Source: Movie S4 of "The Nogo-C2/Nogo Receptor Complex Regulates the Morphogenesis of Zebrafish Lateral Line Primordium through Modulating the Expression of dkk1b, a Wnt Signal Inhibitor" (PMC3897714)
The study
The authors inject zebrafish embryos with morpholinos (antisense oligonucleotides that knock down a gene) against Nogo ligands, receptors and co-receptors, and test what this signalling does in lateral line development. The posterior lateral line (PLL) primordium is a cell cluster that normally travels towards the tail and deposits groups of cells that become neuromasts, the sense organs.

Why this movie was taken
It shows a live embryo with simultaneous knockdown of Nogo-C2 (a ligand) and NgRH1a (a receptor). Companion movies show control, p75 and TROY morpholinos. The line is CldnB::lynEGFP (green), used to see the PLL primordium; other tissues also appear green. The embryo was anaesthetised and embedded in agarose; recording started at 28 h post-fertilization. Single panel, no labels, clock or scale bar. The methods give z-stacks every 30 min over 15 h on a confocal microscope, but the file has about 59 distinct frames, so the interval and duration here are unsure. The paper does not point out which green structure is which in these frames.

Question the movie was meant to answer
How do the position, shape and size of the PLL primordium behave over time in this embryo?

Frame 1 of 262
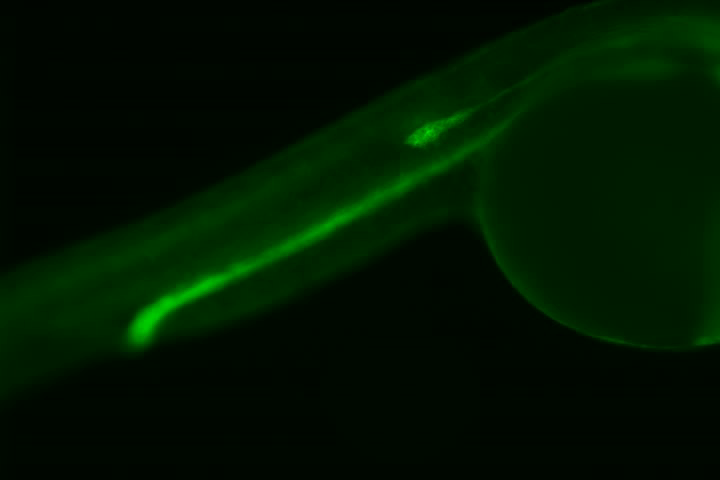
The posterior lateral line primordium is a cohesive epithelial cluster, normally about a hundred cells, that crawls under the skin along the horizontal myoseptum from near the ear to the tail tip. From other work, its cells follow a stripe of the chemokine Cxcl12a using Cxcr4b in front, while Cxcr7b removes the ligand at the rear and keeps the cue directional. Wnt activity maintains the leading cells; Fgf organises trailing cells into rosettes, which are deposited as proneuromasts. Here the embryo has lost both Nogo-C2 and NgRH1a, so the test is whether the cluster still advances, holds together and keeps its size.

At the start, the primordium has already left the head and entered the anterior trunk: I read it as the compact, grainy cluster just tailward of the yolk ball, its membranes marked by lynEGFP. It tapers headward into a thin strand, probably trailing cells, and no separate proneuromast is evident behind it. The longer, brighter tube below, bending ventrally near the end of the yolk extension, is most likely the pronephric duct reaching the cloaca; it also expresses claudin B and offers a fixed landmark. One frame cannot show whether the primordium is moving or delayed.

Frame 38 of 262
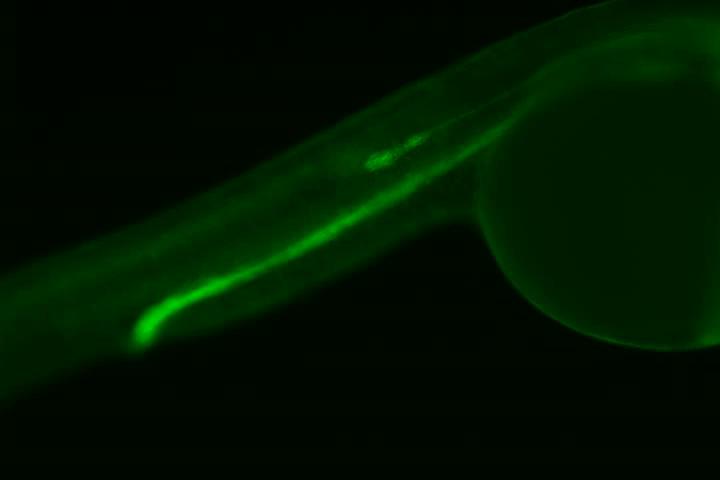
The primordium is migrating tailward, so knockdown of Nogo-C2 and NgRH1a has not abolished its motility or its directional guidance. Its front advances by a little over half the cluster's starting length, while the end of the presumed pronephric duct barely shifts, so this is cell migration rather than drift of the embryo. The cells stay on the myoseptal path, probably still reading the Cxcl12a stripe.

The cluster's shape changes as it moves. The broad, compact body narrows, and by the end a slender neck joins a leading mass to a smaller group behind. The rear edge advances as far as the front and total length hardly changes, so the trailing cells are still keeping pace: the cluster is partitioning locally rather than being pulled out. This probably marks a rear rosette becoming distinct, the first step towards a proneuromast; the companion control primordium forms a similar rear knot and neck. Both groups still travel, so no deposition has occurred. The cluster looks somewhat smaller and dimmer; a focus change could contribute, so cell loss is not established.

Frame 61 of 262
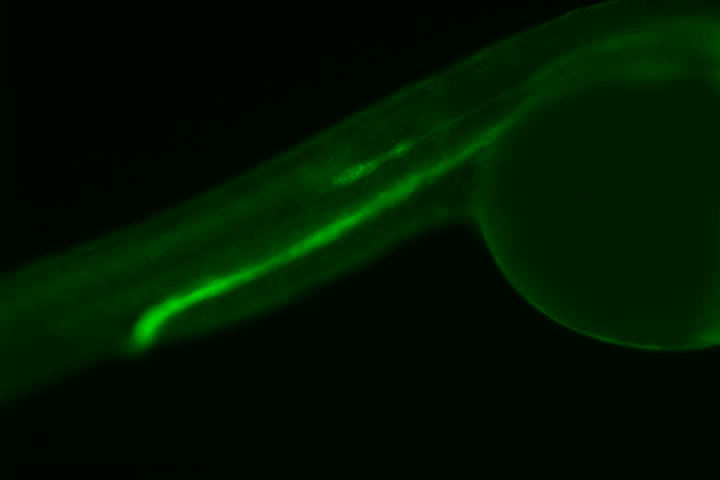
The primordium keeps migrating tailward, but its front now outruns its rear, so the cells are stretched into a narrower spindle. The leading edge gains roughly half the cluster's current length, while the rear knot moves only about half as far. The rear knot is therefore slowing but still being carried along, so no proneuromast has been deposited yet.

The whole gain comes in a single recorded step: the playback holds each image for about half a second before changing to the next, so the jump between still images says nothing about pausing by the cells.

The front has changed from blunt to pointed, suggesting that a few leaders pull on a thin column of followers. Unequal speed with a thin bridge is expected before normal deposition, and the companion control primordium shows the same separation between rear knot and leaders. What differs is bulk: the control's leading mass is broader, so this slender group may hold fewer cells, although one embryo of each kind cannot prove it. The strand running headward persists and is probably a chain of trailing, future interneuromast cells.

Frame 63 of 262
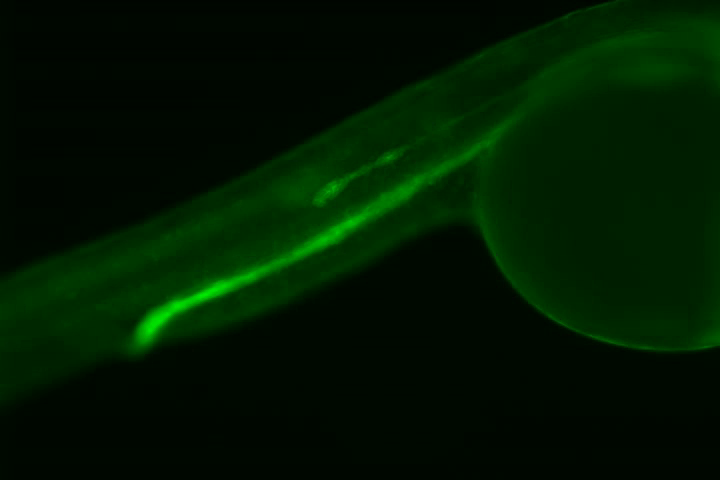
The primordium advances again, and its cells are now sorting into two groups. In this single recorded step the front gains more than a quarter of the cluster's previous length while the rear knot moves about half as far. The presumed duct end stays put, so the difference in speed is real migration, and the front moves no faster than in the step before.

The stretch is concentrated in the middle. The leading cells gather into a short, compact, blunt mass, while those behind are drawn into a longer, thin neck, perhaps only a cell or two wide. The leaders are probably adhering tightly to one another, with traction straining the followers between two more cohesive groups. A soft haze just ahead of the leaders is probably the matching primordium on the far side of the trunk, seen out of focus, rather than part of this group.

The rear knot may be an incipient proneuromast, but it still moves, so it has not been deposited. Such a thin neck would also fit too few cells or poor packing of the trailing region; cell loss is not shown.

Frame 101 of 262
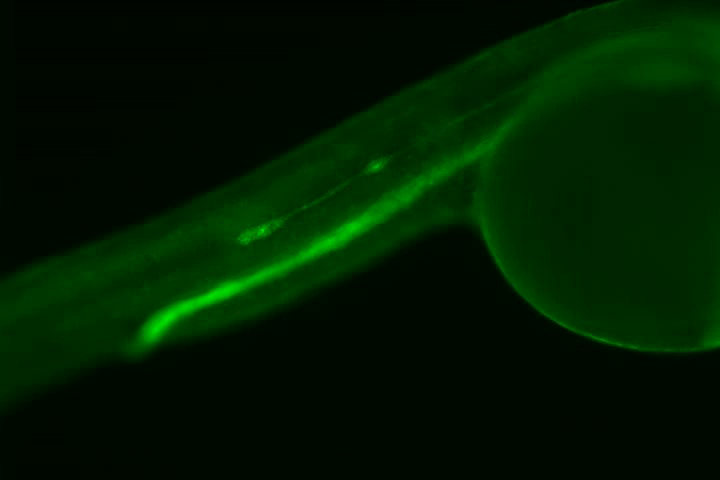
The primordium now appears to be depositing a proneuromast, the first in view: the rear knot brakes and holds its place on the trunk while the leading cells keep migrating. The front advances by about the previous distance from front to knot, whereas the knot moves less than a fifth as far, mostly early on, and then almost stops. The front's three recorded steps are similar in length, so its progress is steady rather than halting.

The cells between them thin into a strand about twice as long, probably a file of interneuromast cells. Deposited proneuromasts normally stay connected this way, so arrest of the knot, not separation, marks deposition.

The knot stays compact, probably held by rosette-type adhesion, and is about as large as a newly deposited neuromast in the companion control, so this organ is not obviously undersized. The leading group lengthens, so it is not visibly shrinking here, but it is clearly shorter and narrower than the control's migrating group. Double knockdown therefore still permits migration and apparent deposition, while the slender primordium could reflect reduced cell number.

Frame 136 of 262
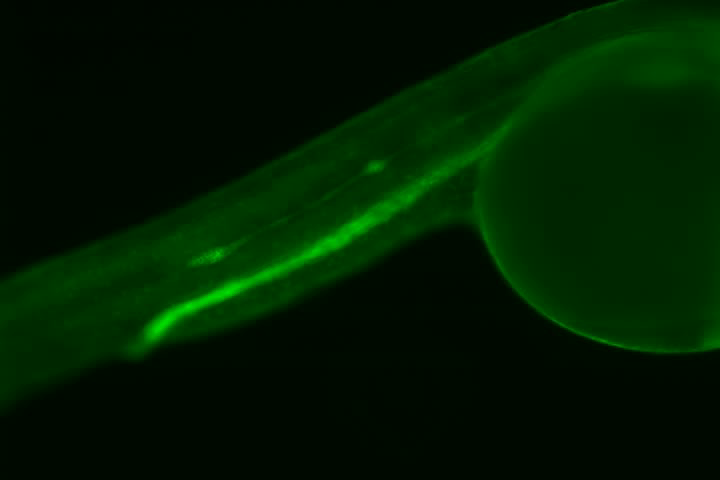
The arrest of the rear knot is now convincing: it holds its place relative to the trunk and presumed duct end while the leading cells migrate about one leading-group length further. This strengthens the reading of a deposited proneuromast, whose cells have probably lost traction or stopped responding to the guidance cue while keeping rosette-type adhesion.

The leading group covers this distance in two recorded steps of similar size, so its migration is steady at the movie's time resolution.

The strand behind it lengthens and becomes fainter, as expected if trailing cells are laid down as a sparse interneuromast file, although the proneuromast softens while the duct sharpens, so a focus change also contributes. No second knot separates. The leaders turn from blunt to pointed at the second step, perhaps by extending forward. The group remains cohesive and small; neither progressive cell loss nor failed guidance is evident.

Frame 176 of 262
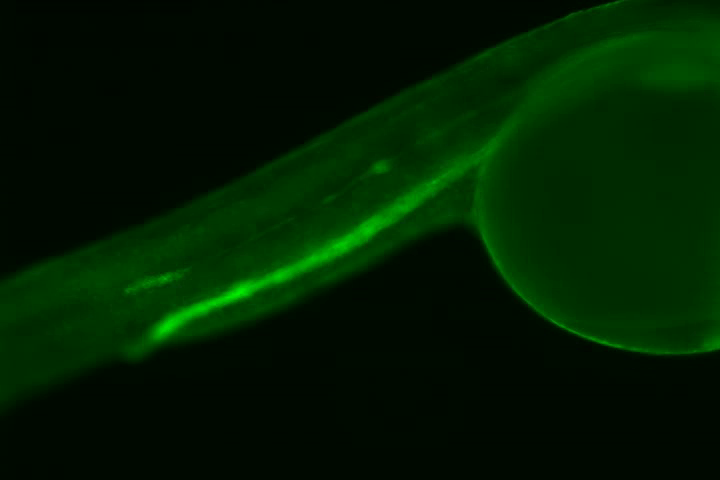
The leading cells keep migrating and now pass the level of the presumed duct end, while the deposited knot stays in register with that landmark. Guidance along the myoseptal path therefore remains intact. The front gains roughly one and a half of the group's earlier lengths, but unevenly: it slows to about a quarter of its previous step, then recovers over two steps to full speed.

The slowing goes with a change of shape. The rear keeps coming while the front lags, so the group shortens into a blunt, compact mass; the leaders then extend a narrow front and stretch it into a thin spindle. This looks like a real transient slowdown of the leaders, with followers catching up, though its cause is unknown and focus could alter the outline.

The strand behind is now faint and patchy, with a small thickening just tailward of the knot, as if interneuromast cells are spreading apart or clustering locally; dim links may persist. No second proneuromast is evident, but the stretch covered since the first is still shorter than the spacing in the companion control, about three quarters of a yolk-extension length, so it is not yet abnormal. The thin leading group may contain too few cells to form another rosette; cell number cannot be read here.

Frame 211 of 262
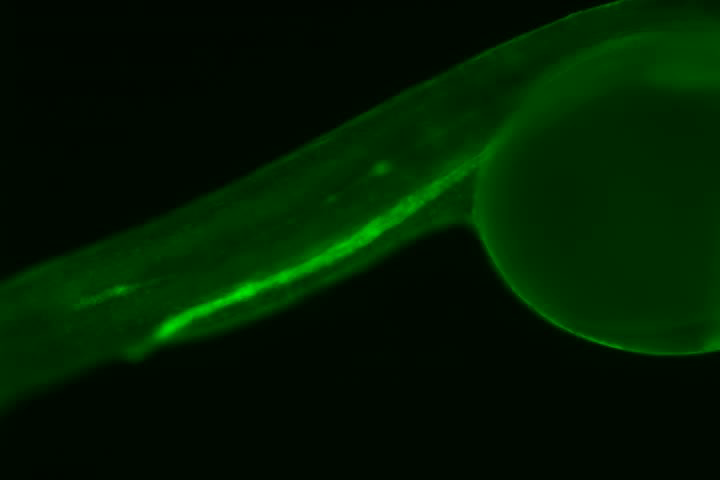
The leading cells continue tailward beyond the presumed duct end, and the group begins to divide again into a denser rear and a thinner front. The front gains a little less than the group's previous length over two recorded steps at its usual pace, while the landmark barely shifts. Guidance along the myoseptum therefore persists.

During the first step, the rear cells draw out into a fine tail behind a compact knot. At the second, a dim, narrow front runs ahead while this knot advances less. The sequence resembles the lead-up to the first deposition, so the knot is probably an incipient second proneuromast. It is still moving, so it has not been deposited, and uneven stretching of a small group would look similar.

The first proneuromast stays in place, and the small thickening tailward of it persists as the strand between them fades. The proneuromast itself dims and softens, so loss of focus probably explains much of the fading, and thinning of interneuromast cells cannot be separated from it. The migrating group looks sparse, yet cell loss remains unproven.

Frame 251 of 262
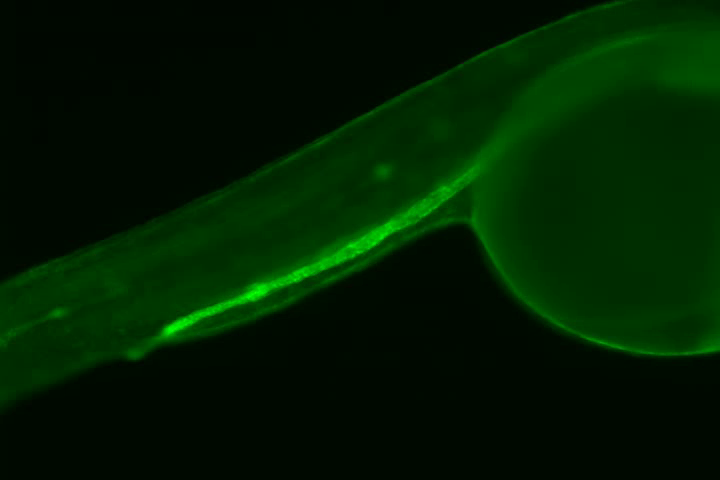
The primordium keeps carrying its denser rear knot tailward, so a second proneuromast has still not been deposited beyond the duct end. The knot travels about one and a third times its starting distance from the front, in three nearly equal steps and a last one about half as long. The front moves somewhat farther, stretching the group before it reaches the edge of the field. This still fits an approaching deposition: in the companion control the rear knot is likewise carried through several steps and slows gradually before it stops. The shorter last step could be the start of such braking. The cells between become thin and dim, as if few followers transmit the pull, but the group's full size can no longer be judged.

The first proneuromast holds its place, rounder and more diffuse, while the small thickening tailward of it fades from view. The duct's cell pattern sharpens meanwhile, so a focus shift probably hides interneuromast cells rather than their being lost. Double knockdown leaves persistent migration with sparse deposition: the moving knot is already about one yolk-extension length beyond the first proneuromast, where the control had placed its second at about three quarters of that length. One embryo of each kind only suggests a wider gap.

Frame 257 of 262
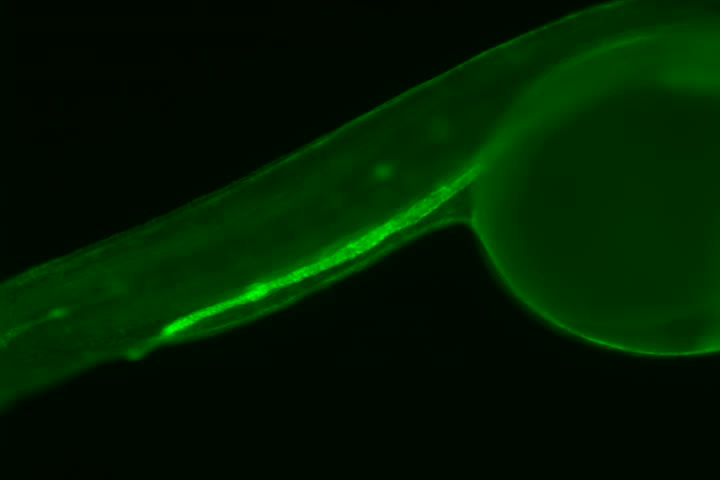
No change in the primordium can be read from this interval, because these frames hold one recorded time point. The rear knot beyond the duct end, the thin link to the cells ahead and the first proneuromast all appear in the same places, but this is one view of them, not evidence that the cells have stopped. Whether the knot is arresting as a second proneuromast therefore remains open.

The leading cells run out of the field, so neither their advance nor the primordium's full size can be followed. The overall reading stands: with Nogo-C2 and NgRH1a knocked down, a slender primordium still migrates tailward and leaves one clear proneuromast in view.

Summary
The posterior lateral line primordium migrates as a connected epithelial group. From other work, its leaders follow Cxcl12a, while Fgf-organised rosettes at its rear are deposited as proneuromasts. In this embryo, lacking Nogo-C2 and NgRH1a activity to an unknown degree, the group advanced along the myoseptal path throughout. The file holds 21 time points, each shown for about half a second. At the stated 30 min per stack this would be about 10 h from 28 h post-fertilization, but the interval is not confirmed.

At frame 1 the primordium was a compact cluster in the anterior trunk. By frame 38 a rear knot was distinct, and by 61 it lagged behind the leaders. Around frames 63–101 the knot braked, and by frame 136 it was deposited. The leaders slowed briefly around frames 151–163, then recovered and passed the presumed duct end by 176. By frame 211 they formed a thin spindle with a second knot, which was still moving, by a shorter step, at the last time point (251). The front had by then left the field.

The bright duct end shifted gradually headward, so the cloacal notch is the steadier landmark.

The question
Position is clear: by frame 211 the front had moved roughly five starting cluster lengths tailward, without sustained arrest or reversal. Per time point it covered about 0.07 of a yolk-extension length, against about 0.085 in the companion control, so it was at most modestly slower if both were sampled alike.

Shape is also clear: a broad cluster (frame 1) became a two-part spindle (61), a short mass (151) and a thin, stretched group (211).

Size is less certain. At frame 1 the cluster was about as large as the control's at its start. After separation the leading group covered roughly half the control's area or less, and was shorter and narrower. Its deposited proneuromast was about control size. Deposition, focus and too few cells may all contribute, and cells cannot be counted. Only one embryo of each kind is shown, so none of these differences can be firmly attributed to the knockdown.

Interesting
1. The leading group is slender yet keeps migrating, and no second proneuromast is established even one yolk-extension length beyond the first; the control placed its next after about three quarters of that length. In other work, a primordium with about two thirds of the normal cell number migrated normally but left fewer neuromasts [PMC5812253], so low cell number would fit. I am confident of the slenderness, not the cause. Nuclear counts, EdU and cell-death labelling, an Fgf reporter, and mutants or mRNA rescue would test it.

2. The strand between deposited and leading cells fades, and a small thickening tailward of the first proneuromast appears, then disappears. The proneuromast blurs while the duct sharpens, so a focus shift is the likeliest reason; real spreading or loss of interneuromast cells has low confidence. Full z-stacks and photoconverted single cells would decide. A haze travelling slightly ahead of the leaders is probably the far-side primordium, and soft stationary spots may be its proneuromasts.

3. The presumed pronephric duct's bright distal end shifts headward step by step, by nearly a tenth of the yolk extension. In other work, pronephric epithelium migrates headward from about 29 h post-fertilization [PMC3399848]. The bright end also recedes in the control, while its duct dims, so this is probably normal remodelling rather than a knockdown effect. Confidence is moderate. Duct cells could be tracked in controls and morphants, with a pronephric marker to confirm identity.

